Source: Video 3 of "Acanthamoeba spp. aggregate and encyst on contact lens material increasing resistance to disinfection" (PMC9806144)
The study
The authors place Acanthamoeba, a free-living amoeba that can infect the cornea, on common contact lens materials. They film its behaviour, and also use staining, RNA sequencing and disinfection tests.

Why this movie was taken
It is one of six like it, one per strain. By file number this is A. castellanii ATCC 50370 (from a keratitis case); no strain is printed in the frames, so this is not certain. About 3,000 motile trophozoites per well were put on lenses held between O-rings in ¼ Ringer's solution, without nutrients, and left 10 min to settle. The 3 × 3 grid has seven labelled lenses (lehfilcon A, comfilcon A, senofilcon A, samfilcon A, fanfilcon A, omafilcon A, etafilcon A), a No Lens well (polystyrene), and a clock with scale bar (2000 µm). Brightfield images (4×, stitched 2 × 2) were thresholded to black and white: white particles are amoebae, single or touching. Imaging was every 3 min for 12 h, then for 30 min at each of 24, 48 and 72 h, so time jumps between these blocks.

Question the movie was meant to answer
How do the number, size and distribution of particles behave over 72 h on each surface, and do the surfaces differ?

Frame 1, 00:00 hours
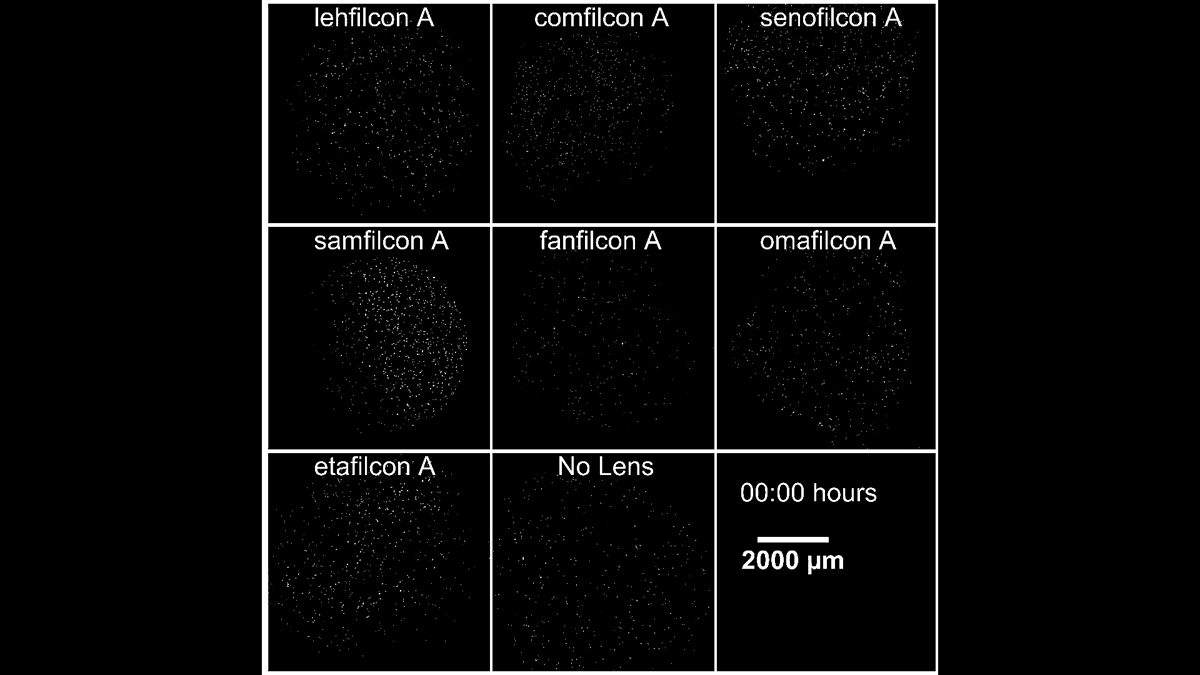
Acanthamoeba trophozoites are single, crawling cells, typically 15–40 µm across, that push out actin-driven pseudopodia and spiny acanthopodia. They normally graze on bacteria. Studies on corneal cells show that they attach partly through a surface mannose-binding protein, but on a clean hydrogel, grip probably depends more on the wettability, charge and softness of the polymer. Here they have salts but no food, so any gain in particle number is unlikely to come from much growth, and over days starvation can push trophozoites to round up and encyst. The experiment asks whether each material lets them stay spread out and roam, or brings them together; touching cells merge into one particle, so clustering should appear as fewer, larger particles.

After about 10 min of settling, the amoebae are mostly dispersed as small, separate particles on all seven lenses and on polystyrene, with no large aggregates; a few brighter specks may be touching pairs. Their density is already uneven: they crowd one side of samfilcon A, favour one part of senofilcon A, and look sparse on fanfilcon A. This early pattern probably reflects how cells sank and drifted over curved lenses, plus differences in thresholding, rather than preference, so each surface is best compared with its own start.

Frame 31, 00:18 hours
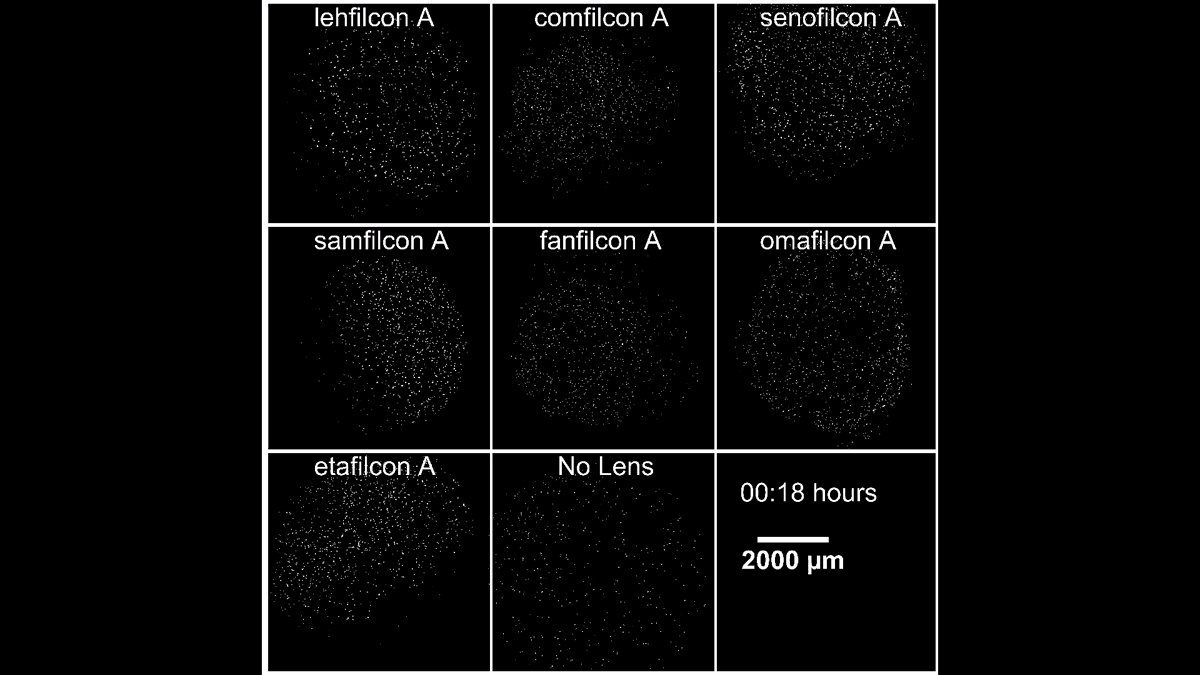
The amoebae are still arriving on the surfaces and being detected there; they have not multiplied. Over 18 minutes particles more than triple on fanfilcon A, roughly double on omafilcon A, senofilcon A and etafilcon A, and rise by more than half on comfilcon A and lehfilcon A, far too quickly for a cell that, even in rich medium, takes many hours to divide. Late-sinking trophozoites are probably reaching the lenses, and others may cross the threshold as they flatten or come into focus. Samfilcon A, already crowded, and polystyrene gain only about a fifth or less, perhaps because cells settle sooner on a flat floor.

The sparse start on fanfilcon A was therefore not lasting, supporting settling or detection over preference. On omafilcon A cells now line part of the rim, while on etafilcon A they have largely vanished from one edge. That cleared zone is wide for amoebae that crawl about 12 µm per minute (measured for unfed trophozoites in PMC8398851), so sliding down the curve, lens movement or focus probably contributes. Particles stay small and separate, with no convincing aggregation on any surface.

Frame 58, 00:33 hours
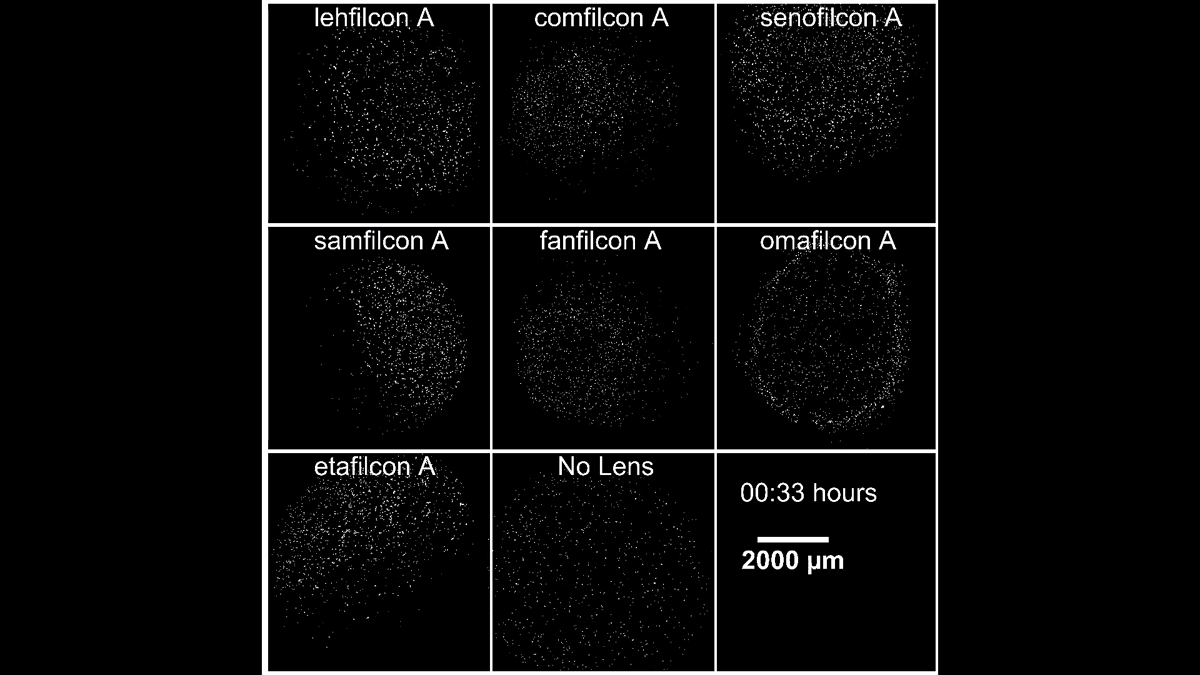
The amoebae are redistributing within each surface, still mostly as separate cells. On omafilcon A they now form a band around most of the rim, where before they lined mainly one side, while the interior stays populated. Omafilcon A carries phosphorylcholine groups, known to resist fouling, so weakly held trophozoites could slip along the curve and collect near the O-ring. But lehfilcon A, whose surface layer is also a phosphorylcholine polymer (PMC9861737), shows no such band, so lens curvature or tilt, with crawling added, is at least as likely.

On samfilcon A the sparse side empties further and its border sharpens, and the cleared zone on etafilcon A persists. Such coordinated clearing over hundreds of micrometres in 15 minutes fits sliding or loss of focus better than undirected crawling.

Polystyrene gains particles clearly, by more than half, nearly all before 00:27, so my idea that cells had already settled on the flat floor was wrong: late arrival, or flattening that makes cells detectable, continues there too. Some specks are larger, on lehfilcon A and etafilcon A for example, perhaps from touching cells, but no surface shows substantial aggregation.

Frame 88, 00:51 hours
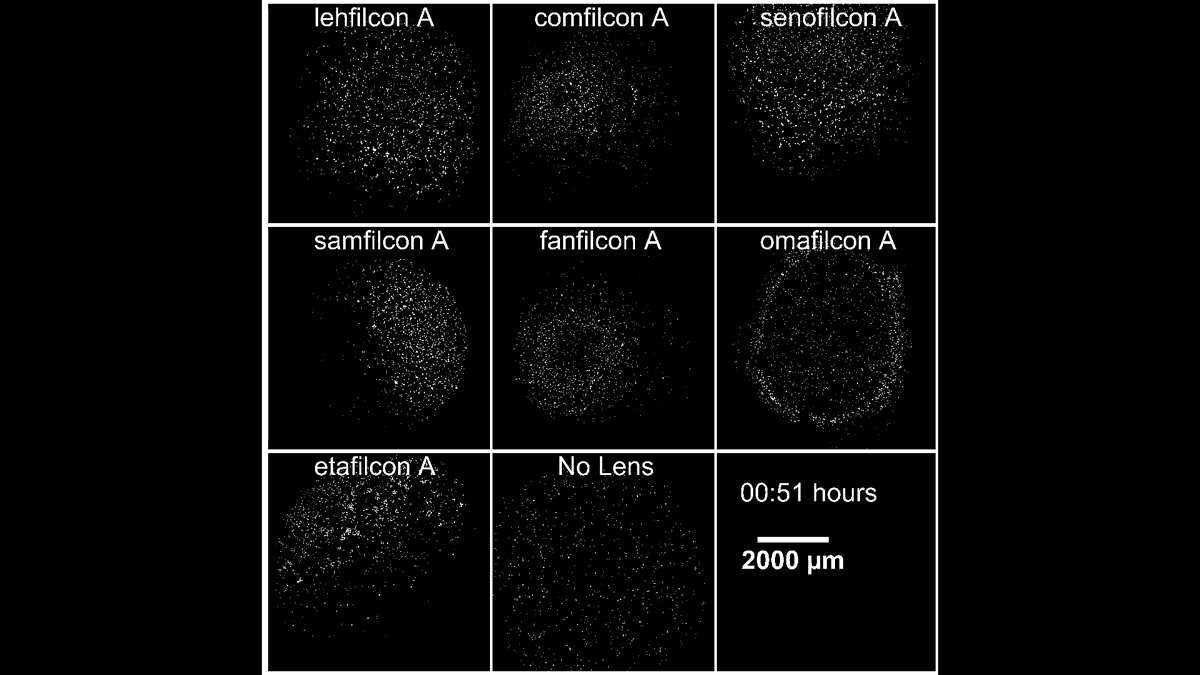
On etafilcon A, the amoebae are starting to aggregate. Over 18 minutes, separate specks within the crowded zone give way to larger, irregular particles, which build up gradually over successive time points and persist. Etafilcon A is a water-rich, negatively charged hydrogel, so trophozoites may grip it weakly and hold on to each other more readily than to the lens. Crowding alone is a weaker explanation, because samfilcon A is just as dense yet its cells stay mostly separate. The images cannot distinguish true cell-cell adhesion from cells that merely touch. Lehfilcon A also has some larger specks, but no comparable clumps.

On fanfilcon A the centre thins progressively, leaving a ring of cells, and comfilcon A shows a fainter version. Outward drift could produce this, but so could the curved lens centre leaving focus. The omafilcon A rim band persists. On polystyrene, cells remain evenly scattered and single, with no clear further gain in number, so the clumping appears to depend on the surface.

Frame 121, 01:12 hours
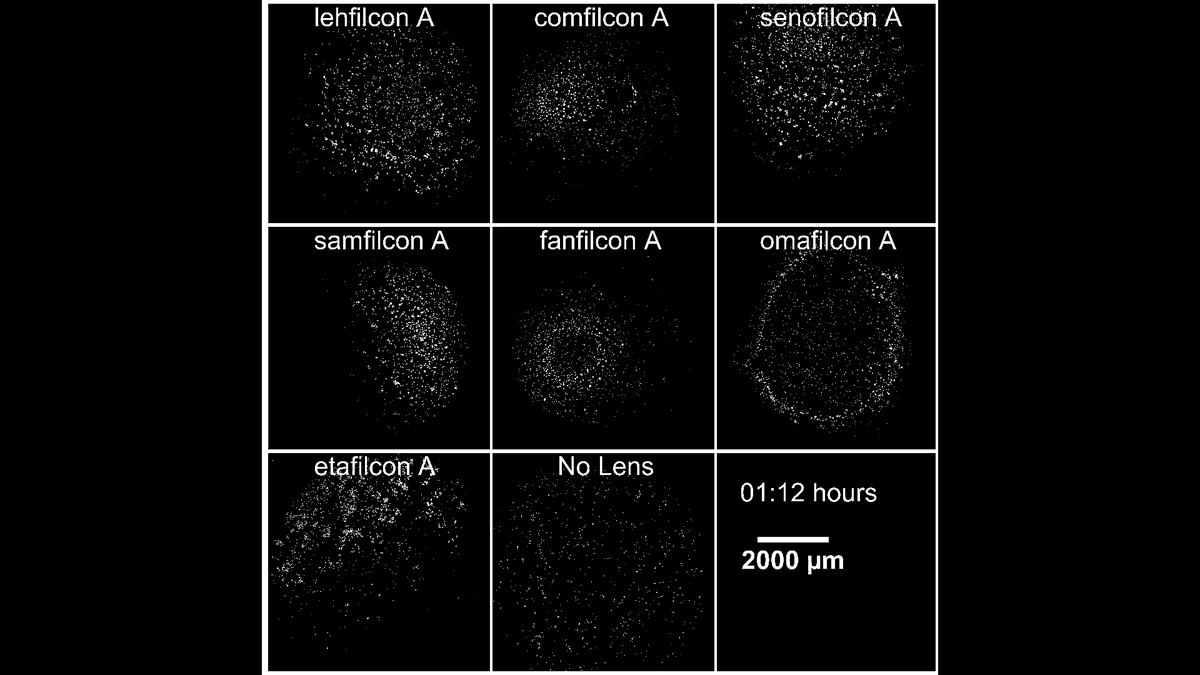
The amoebae are now gathering locally on several lenses, not just etafilcon A. On etafilcon A the crowded zone breaks into denser patches with emptier lanes between them. On senofilcon A and the lower part of lehfilcon A, fine specks give way to fewer, coarser particles, and samfilcon A begins to follow. This corrects my view that clumping was nearly confined to etafilcon A, and weakens its negative charge as the main cause, since the others are silicone hydrogels. The shift is gradual, as expected if neighbouring cells meet by crawling, perhaps a few hundred micrometres in 21 minutes, and then stay together. Slipping along the curve could also push them together.

Crowding is not sufficient: cells in the fanfilcon A ring and the persistent omafilcon A rim band remain mostly small and separate. Comfilcon A cells concentrate near one spot without obvious large clumps. On polystyrene they stay scattered and single, so contact with the lens, or its shape, probably matters.

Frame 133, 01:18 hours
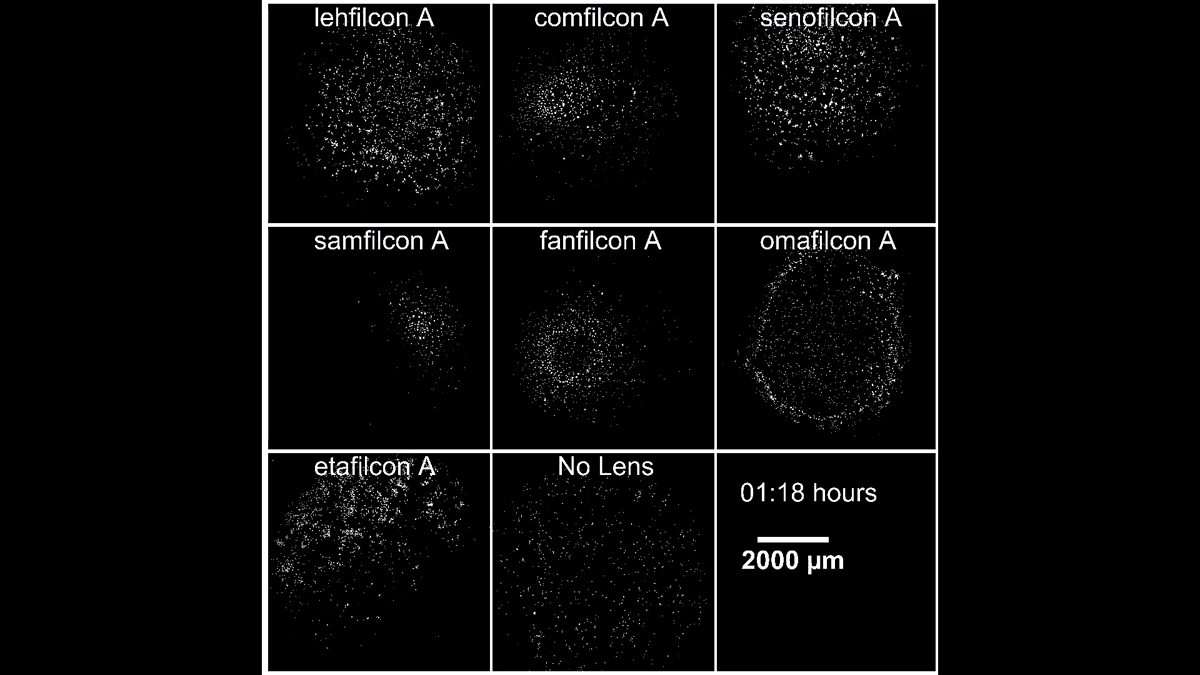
The samfilcon A amoebae have probably not left the lens; most have simply stopped being detected. Within one 3-minute step, by 01:15, detected particles fall from about 590 to 180, leaving a core of smaller, fainter specks where cells were densest, and this reduced pattern then holds. Trophozoites crawling about 12 µm per minute could not clear millimetres that fast, and no matching accumulation appears elsewhere on the lens. A slip of the lens or a focus change that leaves only part of the curve above threshold fits best, though sudden detachment of weakly held cells cannot be excluded. The early clumping on samfilcon A was recorded before detection fell, so it still stands, but the shrunken survivors cannot show whether it continues.

The other populations change little. Senofilcon A cells remain in coarse, separated particles, and etafilcon A keeps its patches and lanes, so those groupings persist for at least minutes. The omafilcon A rim band and fanfilcon A ring also persist, while cells on polystyrene stay scattered and mostly single.

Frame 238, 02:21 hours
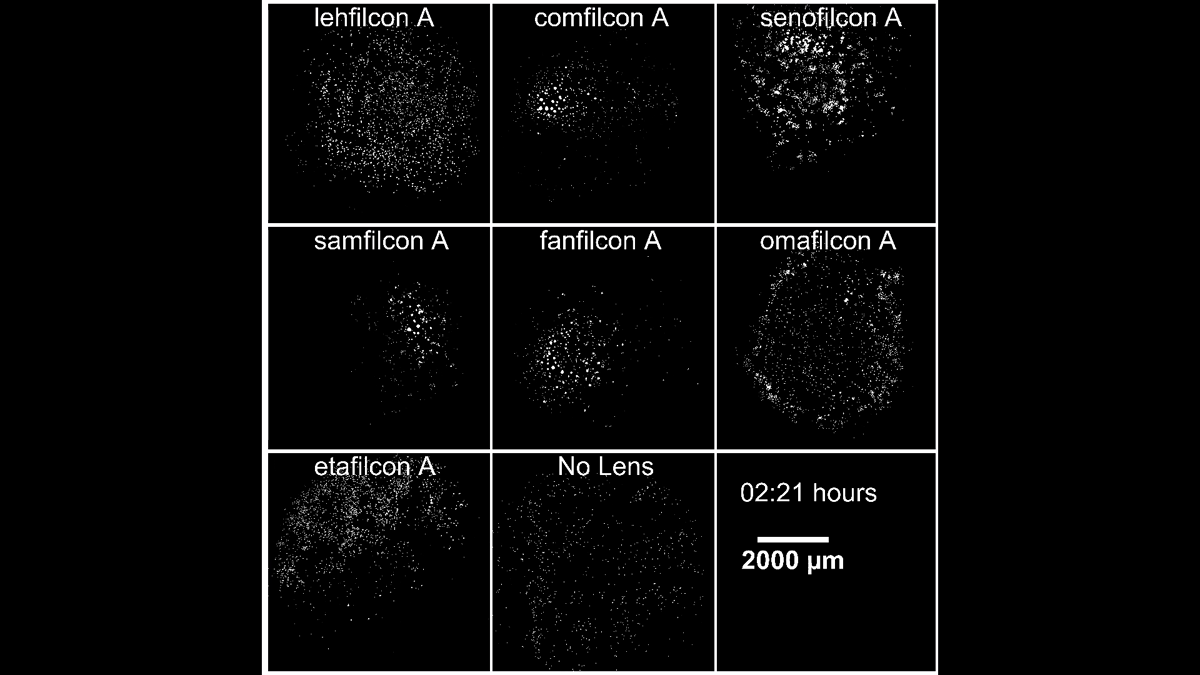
The amoebae now diverge by surface. On comfilcon A, fanfilcon A and samfilcon A, neighbouring cells draw together over the hour into compact, rounded clusters. Specks around each cluster thin as it enlarges, some reaching 100 µm or more, several cell widths. Local merging explains this better than division, and the round outlines suggest that cell-cell cohesion outweighs grip on the lens. Senofilcon A cells also gather, but into irregular, looser masses, perhaps because they stay partly anchored.

Lehfilcon A does the reverse: its coarse particles gradually resolve into fine, evenly spread ones, and etafilcon A follows partway while keeping its patches. Those early groupings were therefore probably loose contacts, so my suggestion that etafilcon A cells hold each other more readily than the lens looks wrong. Flattening or a focus shift could also shrink particles.

The omafilcon A rim band loosens and becomes patchy, with a few small clumps. On polystyrene, cells stay single but no longer spread evenly: about a fifth now lie in one straight band near a side of the well, twice the earlier share, with gaps elsewhere. They may be following a scratch or other feature of the plastic, so crawling cells can gather without sticking to one another. Crowding helps cells meet, but the surface seems to influence whether they stay together.

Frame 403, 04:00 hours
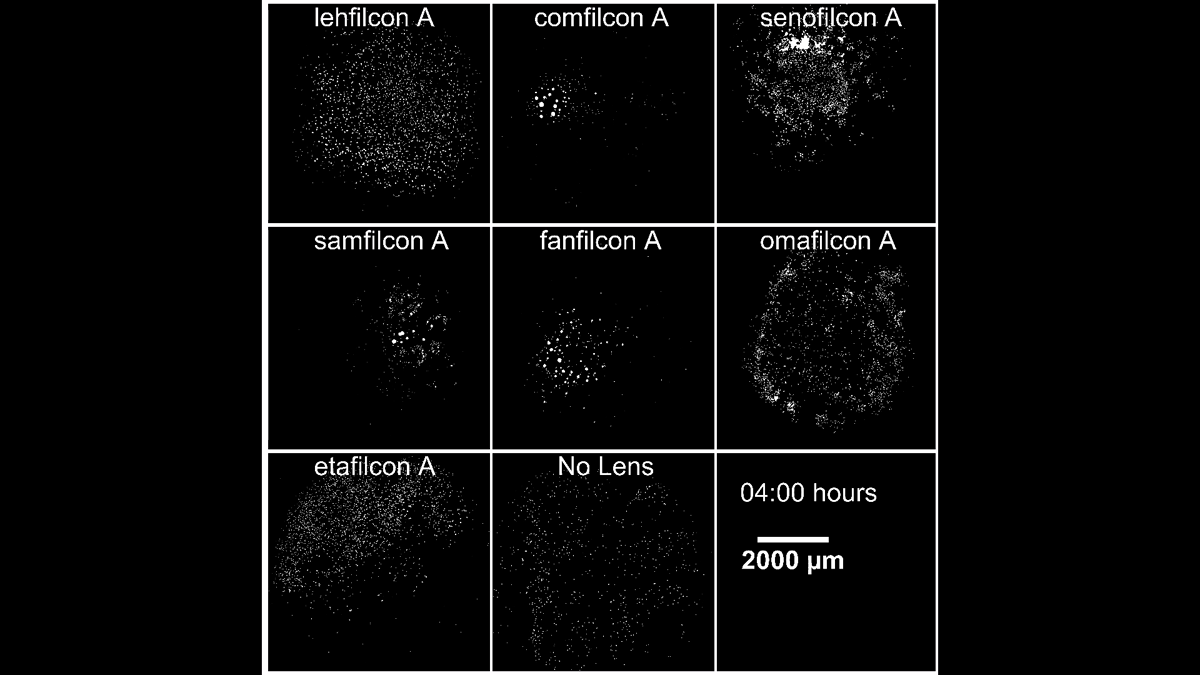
The amoebae's aggregates are now either consolidating or dissolving, so cell-cell attachment looks reversible. On comfilcon A and fanfilcon A, clusters become fewer, larger and more widely spaced as the small particles between them dwindle, consistent with clusters capturing nearby cells and fusing.

Senofilcon A does both. Its densest masses fuse stepwise into one irregular aggregate with a core about half a millimetre across, while coarse groups elsewhere gradually resolve into fine particles. On samfilcon A, a few large clusters persist, but several others give way to clouds of small specks. Because this release is local, trophozoites crawling out of clusters explain it better than a focus shift across the lens. I grouped samfilcon A too firmly with the cohesive surfaces earlier.

Omafilcon A's rim cells are still gathering, and the largest rim clumps roughly double in area, so contact between cells lasts longer there than on etafilcon A, where cells spread into the lanes and erase most patches. Lehfilcon A stays finely dispersed, and polystyrene cells keep their band but remain single, so starvation alone does not drive clustering by four hours. Probably the balance between grip on the lens and cohesion, together with local density, decides which aggregates last.

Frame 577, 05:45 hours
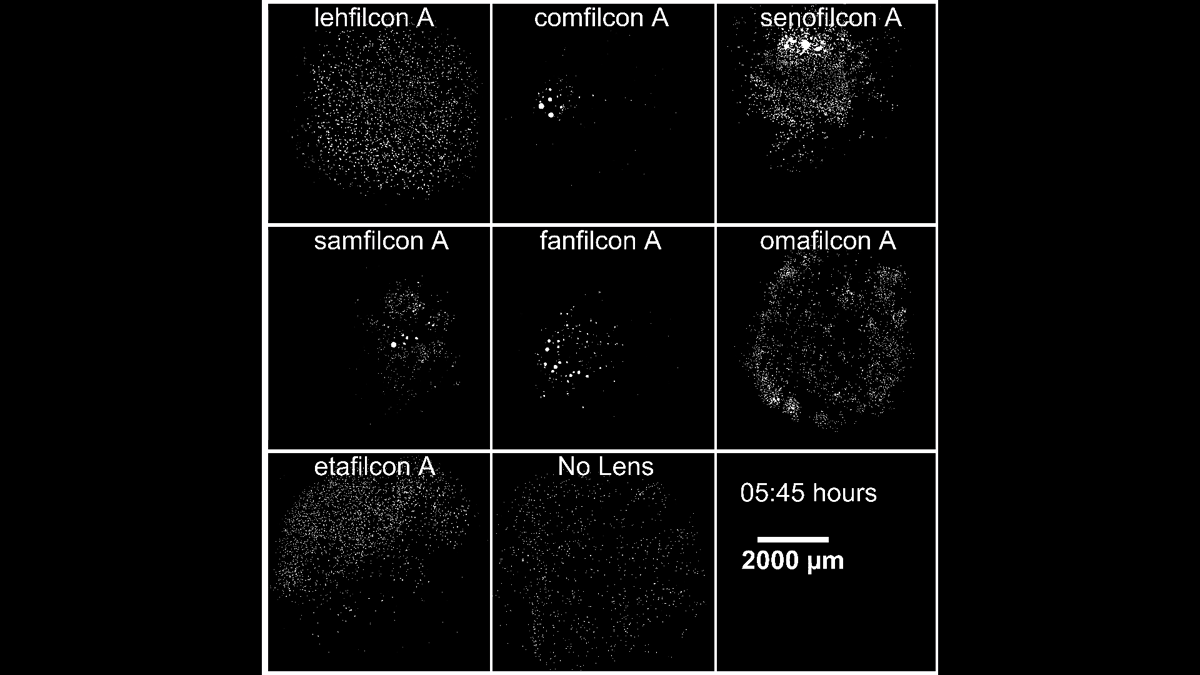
The amoeba clusters on comfilcon A are coarsening by fusion. About ten rounded aggregates become four or five over 105 minutes as neighbours approach and merge, the largest reaching roughly 150–200 µm. The two main samfilcon A clusters likewise join and round up within about an hour, as cohesive cell masses do when cells can rearrange. Cells at the edges probably bridge gaps and pull the masses together. Because the cells can pile up, white area likely underestimates how many each cluster holds. Clusters on fanfilcon A also become fewer, though some small ones may have detached.

Senofilcon A's mass lasts without settling: its lobes join and part repeatedly, often within minutes, around a core that stays in the same place. That fits crowded cells in weak, changing contact, neither fusing into a ball nor dispersing.

Elsewhere, dispersal wins. Omafilcon A's lower rim clump grows until about 05:00, then begins to open into a swarm of fine specks, and samfilcon A's released cells spread further around its surviving cluster. Lehfilcon A, etafilcon A and polystyrene cells stay dispersed, so local contact alone does not commit cells to aggregation.

